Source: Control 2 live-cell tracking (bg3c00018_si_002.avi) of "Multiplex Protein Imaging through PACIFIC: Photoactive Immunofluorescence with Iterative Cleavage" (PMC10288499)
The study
The authors develop a multiplex immunofluorescence method with photocleavable dyes and combine it with live-cell tracking, to ask how EGFR-PI3K-AKT pathway signalling relates to motility of U87 human glioblastoma cells.

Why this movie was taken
It is one of two control recordings, without inhibitor, for comparison with cells given EGFR, AKT or p70S6K inhibitors, alone or combined. Which comparison this control belongs to is not stated. Cells in a 35 mm dish were filmed in an incubator at 37 °C. Single panel: cells are pale on black; the imaging mode is not stated. Circles and coloured lines appear to be the TrackMate overlay, marking tracked cells and their paths; whole paths are already drawn in the first frame. The colour code is not explained. The methods give 16 h at 2-min intervals, but the file has 265 frames, so time per frame is uncertain. No scale bar or clock.

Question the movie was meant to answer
How do U87 cells move without inhibitor, and how far and how directly does each cell travel?

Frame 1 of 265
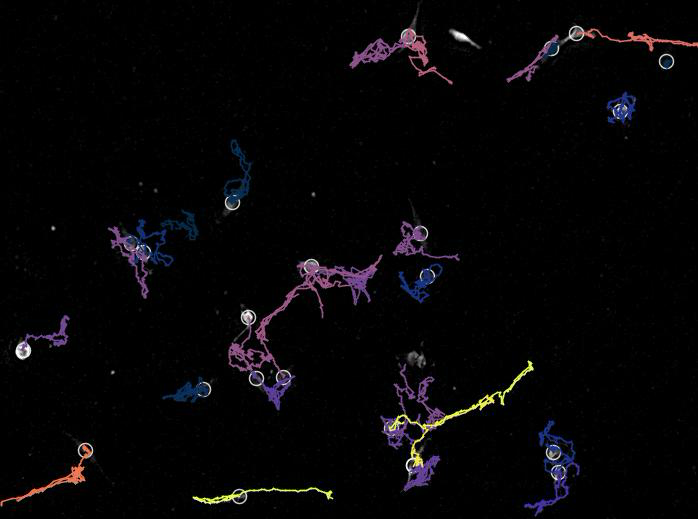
U87 glioblastoma cells migrate singly over the dish floor, at a density low enough that most have open space around them. In mesenchymal-type cells like these, actin polymerisation pushes out a leading process, integrin adhesions grip the surface, and actomyosin pulls the body and rear forward. Active EGFR recruits PI3K, whose lipid product PIP3 helps activate AKT and bias protrusion; p70S6K, activated further down through mTORC1, has also been linked to actin remodelling and migration. No inhibitor is present here, so the movie sets the baseline speed and directness against which blocking these kinases is judged.

At the start the population is already mixed in shape. Several cells are elongated with thin processes, including a bright, untracked spindle near the top, as expected of polarised, attached cells. A few are compact and bright, such as the one at the left edge; these may be rounding for division, poorly spread or unhealthy, and one frame cannot say which. Some cells sit in close pairs, possibly sisters.

The tracks, drawn in advance, summarise movement still to come: some cells will cover long, fairly straight routes, partly retraced, while others wander in tangles close to home. Genetically similar cells in one dish thus differ widely in persistence.

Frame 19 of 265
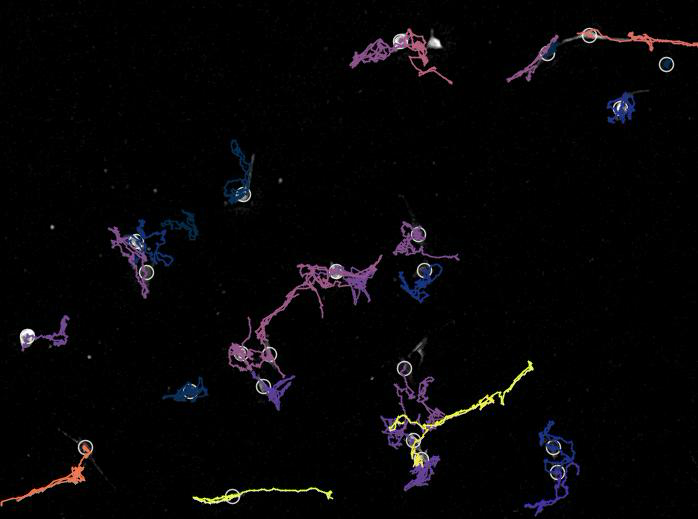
The cells mostly move by drawing the body along a process already laid down. The clearest case, left of centre, starts as a bright compact body with a thin process toward the tangle below, and the body slides steadily along it, as expected if actomyosin contraction pulls against adhesions in the process.

The upper-left cell reverses polarity instead. It keeps a process on its lower side until late in the interval, then loses it quickly, shows a new one on the opposite side and shifts that way. The old tail's adhesions probably released, freeing the cell to advance. Such switches would make tangled, poorly directed tracks.

The untracked spindle at the top shortens, becomes compact and approaches its tracked neighbour; contact guidance or chance could explain this. The close pair on the left separates mainly because one member moves away. The bright round cell at the left edge stays rounded without dividing and shifts only slightly.

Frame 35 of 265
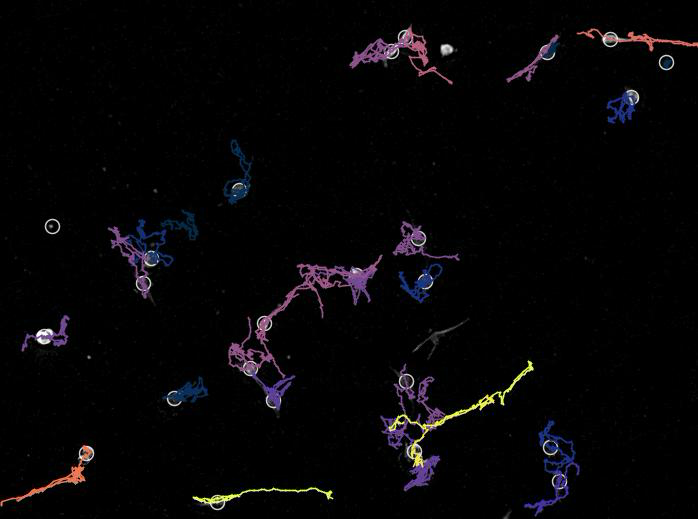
Motility here comes in bursts, and one cell probably divides. The tracked cell at the top, already rounded and without processes at the start, stays smooth and bright for about eight frames, then opens out within about five into two bodies that move apart and are tracked separately. Rounding followed by two cells in place of one is what mitosis gives, although the furrow itself is hidden by the overlay.

The cell at the left edge stays put at first, then moves steadily inward by about one body width while remaining round and bright. Nearby specks stay fixed, so the dish is not drifting; the cell is probably viable and pulling on weak adhesions, although loose attachment could also let it slide.

The top-right cell barely moves while a thin process trails toward its neighbour. That process is gone by the end, and the body has stepped away, consistent with rear adhesions giving way. Near the lower left, another cell loses both its long processes and becomes compact but hardly shifts, so retraction alone does not produce travel.

The untracked cell at the top re-extends and branches, then rounds up quickly, showing that its earlier shortening was reversible. The untracked cell right of centre stretches into a long, branched form.

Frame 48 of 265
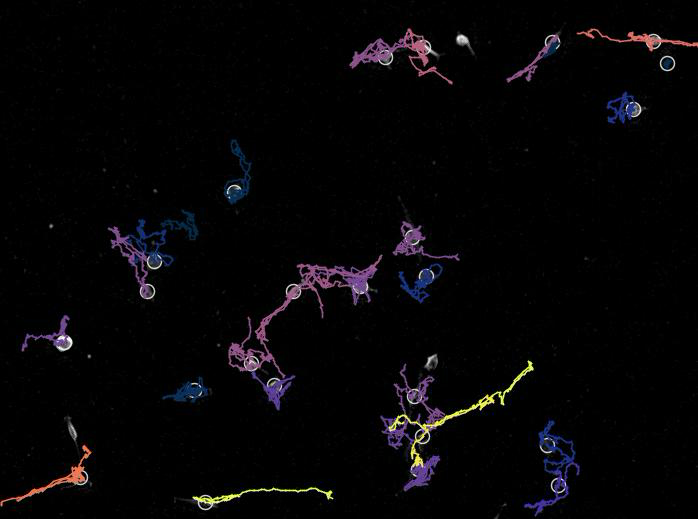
The lower-left cell, compact and bright at first, appears to divide. It draws out into two bodies joined by a thin strand, and these move apart in opposite directions, the upper one as an untracked spindle still trailing a thread toward the other. Daughters of cultured cells often crawl apart like this, stretching the bridge left by cytokinesis, although two overlapping cells separating could look similar. If this is the cell that lost its processes earlier, that was probably mitotic rounding rather than failed migration. The track follows only one product.

The untracked cell at the top instead re-extends as a single body and moves away from its neighbours, which argues against mitosis there. The untracked cell right of centre quickly collapses its long arms, then shifts about a body length, as if released adhesions had freed it.

The round left-edge cell continues inward but slows. Two polarised cells, left of centre and at top right, keep their direction, the latter moving fastest at the end.

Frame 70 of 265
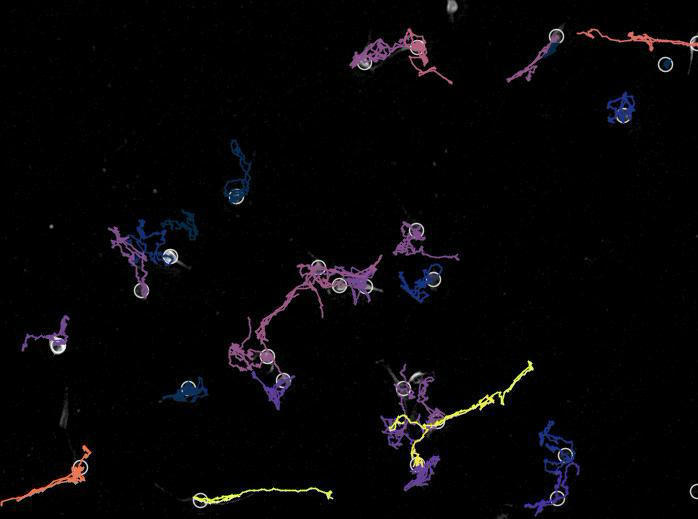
The cells keep alternating between runs and pauses, and another probably divides. In the central cluster, a cell that stays compact at one spot for most of the interval lengthens late and within about two frames becomes two tracked bodies that move off in opposite directions. This sequence fits mitosis and respreading better than two overlapping cells, although the overlay hides the furrow.

The left-of-centre polarised cell reaches this cluster early and then stalls, probably because its leading protrusion loses dominance. The top-right cell runs to the field edge, where its path is cut off, so its travel will be underestimated.

Near the lower left, the upper presumptive daughter elongates and dims while its sister stays close to where they separated. This fits respreading and flattening after division, though a focus change could also dim it.

The bright cell of the left group does the opposite, becoming compact as it shifts inward and puts out a thin process at its side. Right of centre, another cell extends a long process and loses it with little net travel, an exploratory extension that probably never bore enough traction. The round left-edge cell now drifts slightly back.

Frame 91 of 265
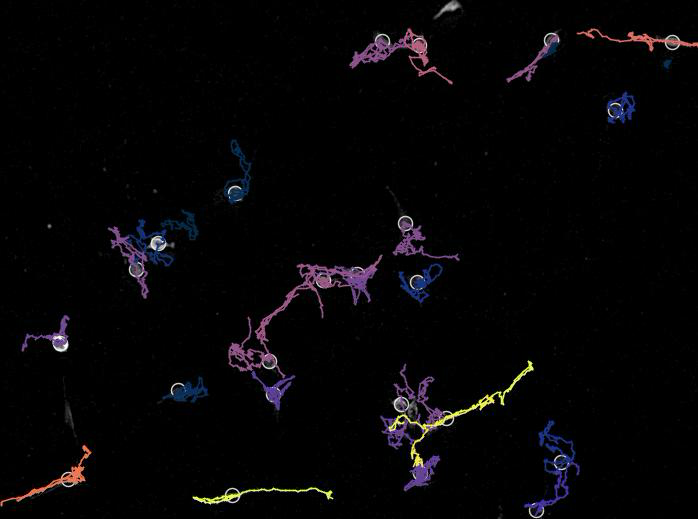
Several cells now travel away from an old process, so tail release drives movement as well as pulling along a leading process. In the left group, the bright cell's long process shortens as its body shifts to the opposite side. In the lower-central group, one cell holds a long process while edging along it, then loses it quickly and reverses. Rear adhesions probably gave way under actomyosin tension, letting another side lead. The tracked cell along the lower margin, in contrast, starts a steady run after a pause, leaving its faint tail behind.

The cell that had reached the field edge stalls there, then heads back along its route, so my earlier concern about truncated travel applies less. Such reversals lengthen a path without adding displacement.

In the central cluster, one presumptive daughter meets the cell that had arrived earlier, and the two are briefly marked as one. They then separate, and the arriving cell passes on toward the other daughter, so three bodies are marked at once for a few frames before marks merge again. The merging is therefore an overlap of cells, not evidence against the division. The round left-edge cell barely moves.

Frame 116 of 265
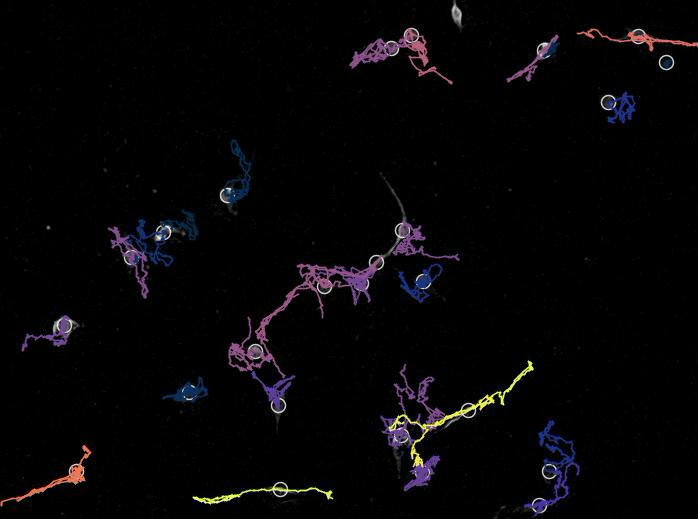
The round left-edge cell begins to spread, which supports it being viable and only weakly attached before. It stays bright and compact at first, then dims and puts out broad, flat margins as it edges upward, probably because new integrin adhesions let actin-driven protrusions hold. Meanwhile the upper presumptive daughter shortens into a compact spindle and crawls steadily toward this cell. By the end the two touch or overlap, so part of the broad outline may be the daughter.

In the left group, the bright cell withdraws its processes and stays round for about fifteen frames, then late in the interval draws out along one axis with a bright lobe at one end and a process at the other. This looks like a mitotic cell elongating and respreading, although no furrow is resolved yet.

In the central cluster, a second tracked object reappears and separates as its neighbour moves outward, as expected of two overlapping cells. Late in the interval, a slender process links that outward-moving cell to the cell above, whose opposite process also brightens. This could be contact, or a single stretched bipolar cell marked twice.

The lower-margin cell maintains its run at nearly constant pace, indicating stable polarity. The top pair converges, then parts.

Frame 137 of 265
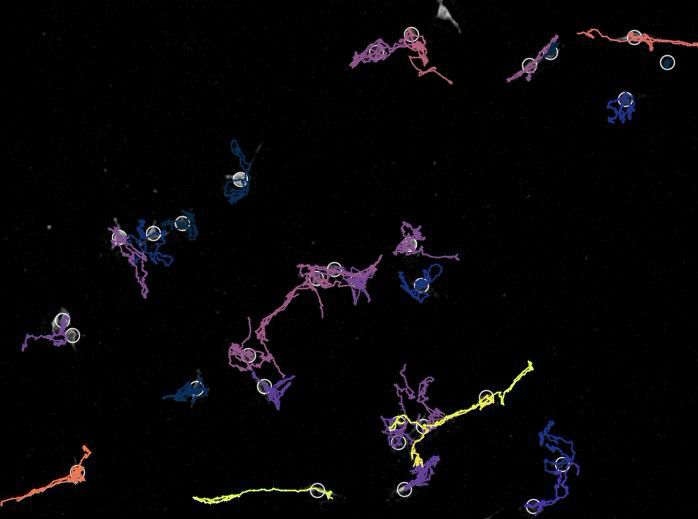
The stretched connection in the central cluster gives way. The upper cell first draws in its long free process within a few frames, then loses the process linking it to the cluster. Its body barely shifts and ends compact, so retraction again gives little travel. The cell marked on the link moves back into the cluster and stays distinct there for several frames before the marks merge, as if it had been held out under tension, so it was probably a real cell and not a thickening.

In the left group, the elongating bright cell becomes two bodies with processes pointing apart, soon tracked separately, which supports division. In the linear pair at top right, a second tracked body also appears beside a cell that had recently been round, so another division is likely.

The upper-left cell turns retraction into movement: it extends a process away from its faint tail, then the bright body shifts about a body length toward it and rounds up. The cell below the cluster's long path loses its tail and creeps the opposite way, as if rear adhesions had released.

At the left edge, the broad outline resolves into two bodies, supporting contact with the presumptive daughter. The lower-margin cell maintains its run.

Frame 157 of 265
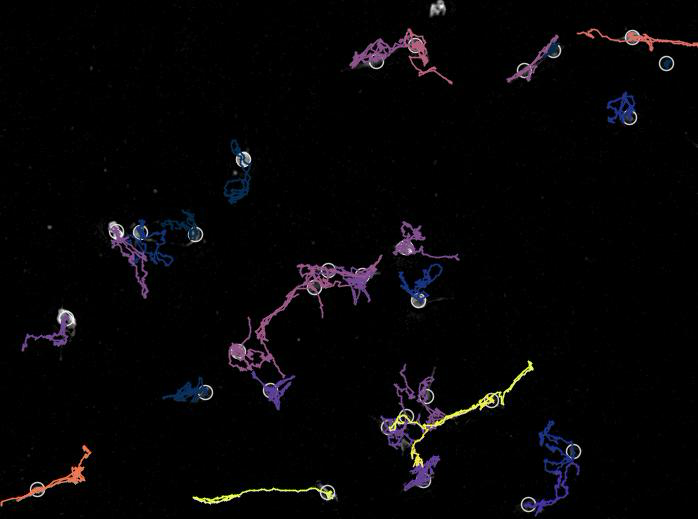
Two cells round up and appear to start cytokinesis. In the left group, the bright cell withdraws its processes, stays smoothly round for about nine frames, then abruptly becomes two-lobed. The untracked cell at the top draws in its arms, rounds up for a similar time, then turns irregular within a single frame. An actomyosin ring would act this fast; blebbing could look similar for a moment, and no separated daughters are visible yet. Other cells are also compact, including the upper-left cell and both tracked cells right of centre, so several may be entering mitosis together.

At the left edge, the second body, with processes of its own, slides against or beneath the bright cell and is lost by the tracker, leaving a dim margin and a fixed thin thread below. The thread starts from this second body, so it is probably that cell's process and not the bright cell's tail.

The upper-left cell advances toward its long process, which shortens and disappears, as expected if it pulls on adhesions there. At lower left, the tracked cell leaves its pause and runs steadily toward the field edge, picking up speed, while the lower-margin cell ends its run and stalls.

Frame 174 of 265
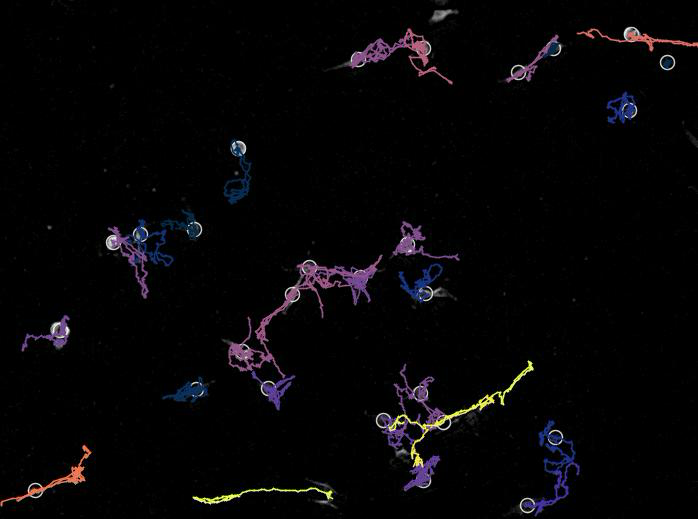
Cell divisions now cluster. The untracked cell at the top keeps two clear lobes for about thirteen frames before they flatten together into one elongated outline, far longer than a passing bleb, so two daughters probably respread side by side. Right of centre, the lower tracked cell, round at first, splits within a few frames: a dim, branched body pulls out of its side and spreads with processes of its own while the tracked body stays behind. The cell in the tangle left of centre and the stalled lower-margin cell each also resolve into two bodies, the latter just as its tracking ends. In the left group, the two-lobed cell becomes compact again, which leaves its outcome open.

Polarity keeps switching elsewhere. The lower-left cell runs almost to the field edge, pauses, then turns back along its route, adding path length but little displacement. At the left edge, the bright cell moves back as the thread below it shortens, and a dim body is just visible beneath it, probably the hidden neighbour.

New runs begin too: one cell leaves the central cluster along the long path, and the left member of the top pair moves away from its neighbour, a long process appearing ahead of it late.

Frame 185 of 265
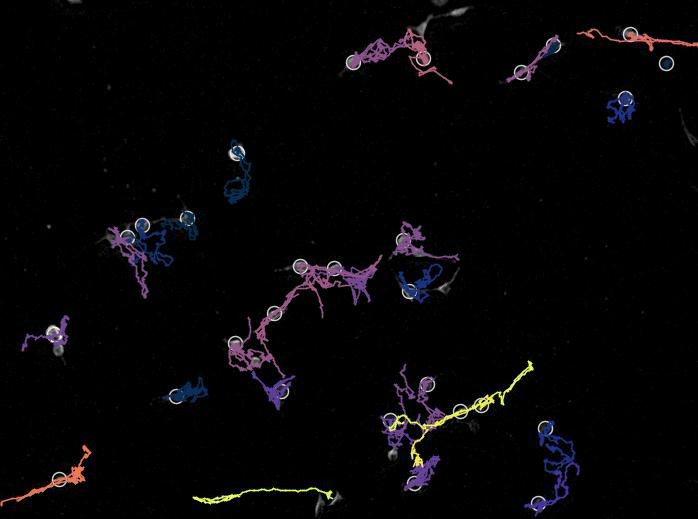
Compact cells open out into pairs, which settles several division readings. The elongated cell at the top draws out into two spindles joined by a thin strand, as daughters do when they crawl apart and stretch the bridge left by cytokinesis, so that division is now clear. In the left group, the bright cell stays round at first, then dims as faint margins spread and resolves into a pale body and a tracked one, probably the daughters of its earlier cleavage. Right of centre, the branched body moves off, still linked to its tracked sister by a strand, and the cell above them also gains a second body at its side. The upper-left cell, round until now, turns oval within one frame, perhaps its own cleavage.

Below the central cluster's long path, the two bodies from the tangle part again, one tracked. At the left edge, a dimmer lobe with a process emerges beneath the bright cell, probably the neighbour hidden there.

In the lower-central group, a second tracked object travels up the straight outgoing path behind the first, so a swap between these two tracks is possible. The lower-left cell keeps retracing its route, and the long-path cell runs on, then slows.

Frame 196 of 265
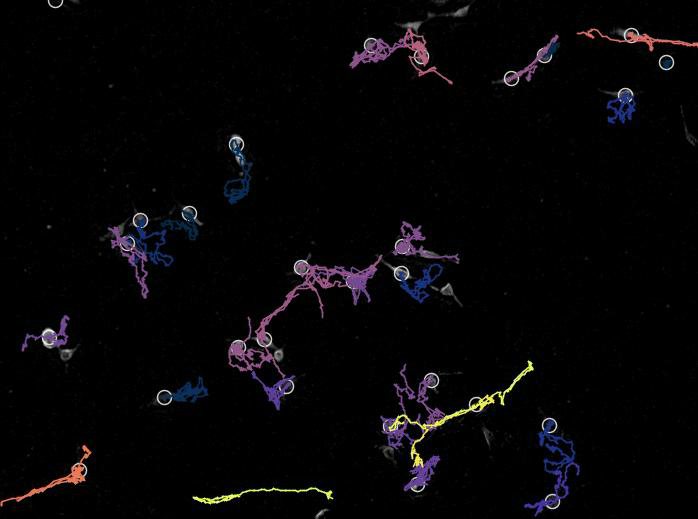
Sister cells and cells that overlapped now move apart. The upper-left cell, oval and then compact since its abrupt change of shape, lengthens and separates into two bright bodies joined by a strand, as expected of daughters respreading after cleavage. At the left edge, the dimmer lobe pulls clear of the still-round bright cell, with processes of its own, so it is a separate cell, possibly the hidden daughter. Below the long path, the untracked body crawls outward from its tracked partner. Right of centre, the lower tracked cell advances toward its thin process while its branched sister shifts away and the strand between them stretches. These separations suit independent protrusion and traction in each daughter; repulsion on contact is possible but untested.

At the top, the two spindles stay connected by their strand as each extends away from the other.

Runs end as others reverse. The long-path cell moves quickly toward the pair below the path, then slows beside it. The lower-left cell completes its return and stalls, while the left member of the top pair and the right-hand cell of the central cluster retrace their routes, adding little net displacement.

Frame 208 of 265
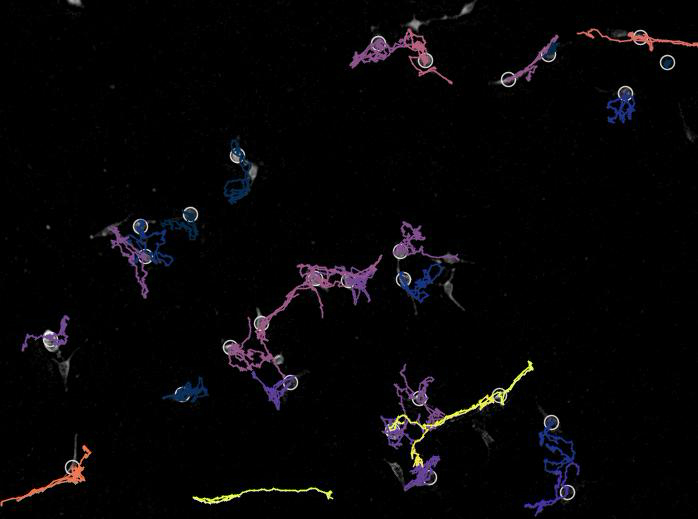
Cells that have just divided or separated now polarise independently. The two upper-left bodies, at first joined by a strand, lose it: the lower, untracked one swells and shifts sideways while the tracked one moves back, so the parent has become two cells with their own axes. At the left edge, the dimmer cell stretches out long processes while its bright neighbour stays compact, consistent with firmer adhesion and traction. The two daughters at the top remain linked by a long, beaded strand as each extends away from the other.

Tail release again accompanies travel: in the central cluster, the left cell moves inward, and its trailing process shortens and is lost as the body advances. The long-path cell pauses, then turns back along its route late, with a process ahead of it, probably a newly dominant front. By contrast, the lower-left cell shows a long process late but barely moves, so protrusion alone is not yet producing travel. The cell on the straight path moves outward again, polarised while others reverse.

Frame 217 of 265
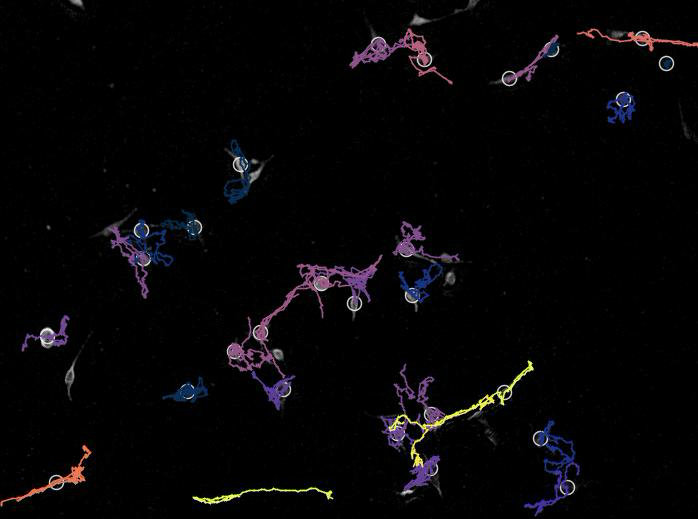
Loss of a process again precedes travel. The lower-left cell draws in its long upper process, then moves away from it toward the field edge, fastest late. That process was therefore more likely a restraining tail than the exploratory protrusion I suggested. The long-path cell also loses its upper process and backs away, so that process did not become the lasting front I proposed.

Elsewhere, cells pull along leading processes. The right cell of the central cluster makes a quick step out, then creeps toward a thin process. The lower tracked cell right of centre follows a process that shortens as the body advances, consistent with actomyosin pulling on adhesions there. Its untracked neighbour collapses its long arm and becomes compact, with no division visible.

At the left edge, the dimmer cell becomes a clear spindle and moves farther from its still-round neighbour. The second upper-left body now carries its own processes, strengthening the two-cell reading.

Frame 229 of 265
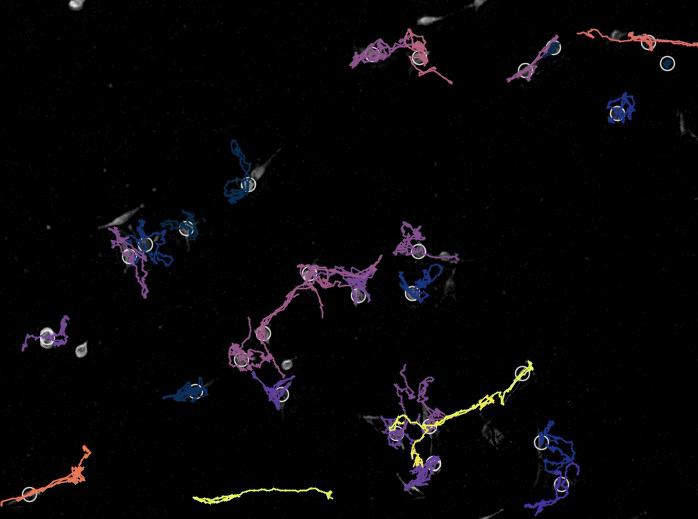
The left-edge spindle gives the clearest case so far of rear release followed by pulling along a front. It first loses its lower tail, then its body advances along the long upper process, which shortens and disappears as the cell rounds up. Actomyosin contraction against a front anchor would explain this sequence. Its bright neighbour stays round and fixed.

The two upper-left bodies move apart in opposite directions, the untracked one along its own long process, which makes a bulging rear unlikely. The lower-left cell continues toward the field edge but slows, while the lower-central cell nears the end of its straight path with its polarity intact. At top right, the cell of the linear pair leaves a thin process behind and retraces its route toward its neighbour.

Right of centre, the compact untracked cell dims and spreads again, so its collapse was reversible. The long-path cell scarcely moves, so its backward run has stalled.

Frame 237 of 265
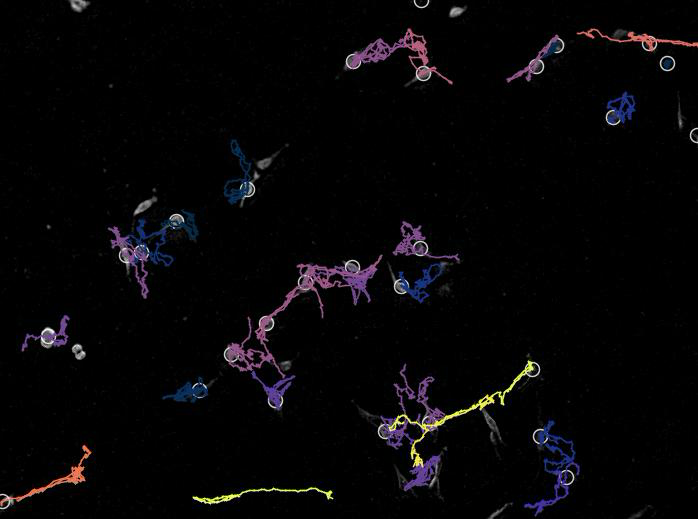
The left-edge cell that rounded up earlier now divides, the clearest division so far. It stays smooth and round for most of the interval, then between one frame and the next becomes two similar, compact bodies pressed together, as expected when an actomyosin ring cleaves a mitotic cell. Before rounding, its body had travelled about two of its own diameters along its upper process, so that pull was real and mitotic entry followed straight after it. Its bright neighbour stays round, so roundness alone does not predict division.

Elsewhere migration continues. The upper-left untracked cell moves further from its sister, leaving a small bright thickening between them, either its tail or a stretched link. The untracked spindle above the left group shortens as its body advances toward one end. Below the straight path, what looked like one spread cell shows a cleft and is two bodies lying side by side, which then narrow and slide into line. The right cell of the central cluster reverses and jumps upward late. The lower-left cell reaches the field edge, so any further travel may be missed.

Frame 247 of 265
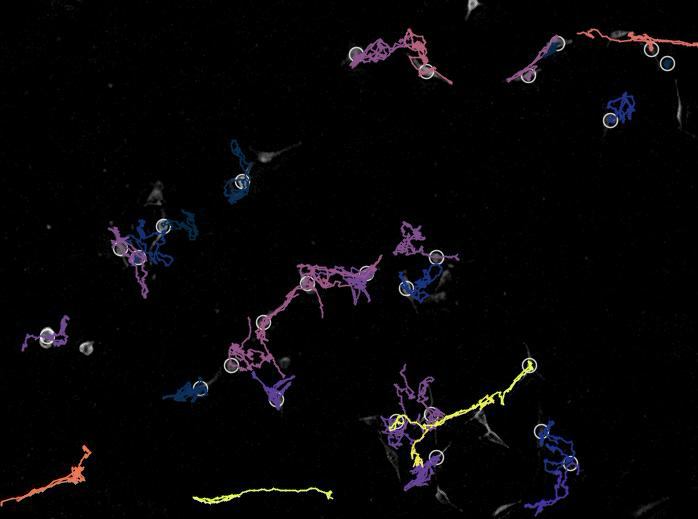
The newly divided left-edge cell leaves its rounded state. The two bodies remain distinguishable at first, then merge into a single elongated outline and finally one compact body, displaced slightly away from the still-round neighbour. The daughters are probably overlapping as they re-adhere: the pairs at the top and in the left group also merged into one outline after cleavage and parted later. A regressed furrow is possible but less likely.

The untracked spindle above the left group contracts into a bright, compact body, then dims and fans out, probably as new adhesions let it flatten. The upper-left tracked cell loses its lower tail and creeps toward the thickening beside its sister, which disappears late and leaves a slender process; this suits a process being drawn in more than a tail left by the sister. Below the straight path, the two bodies lie end to end, joined by a thick strand.

Right of centre, the lower tracked cell quickly loses its long process but barely shifts, while its upper neighbour runs steadily. The straight-path cell has stalled. The lower-left cell is no longer tracked after reaching the field edge, which truncates its measured travel.

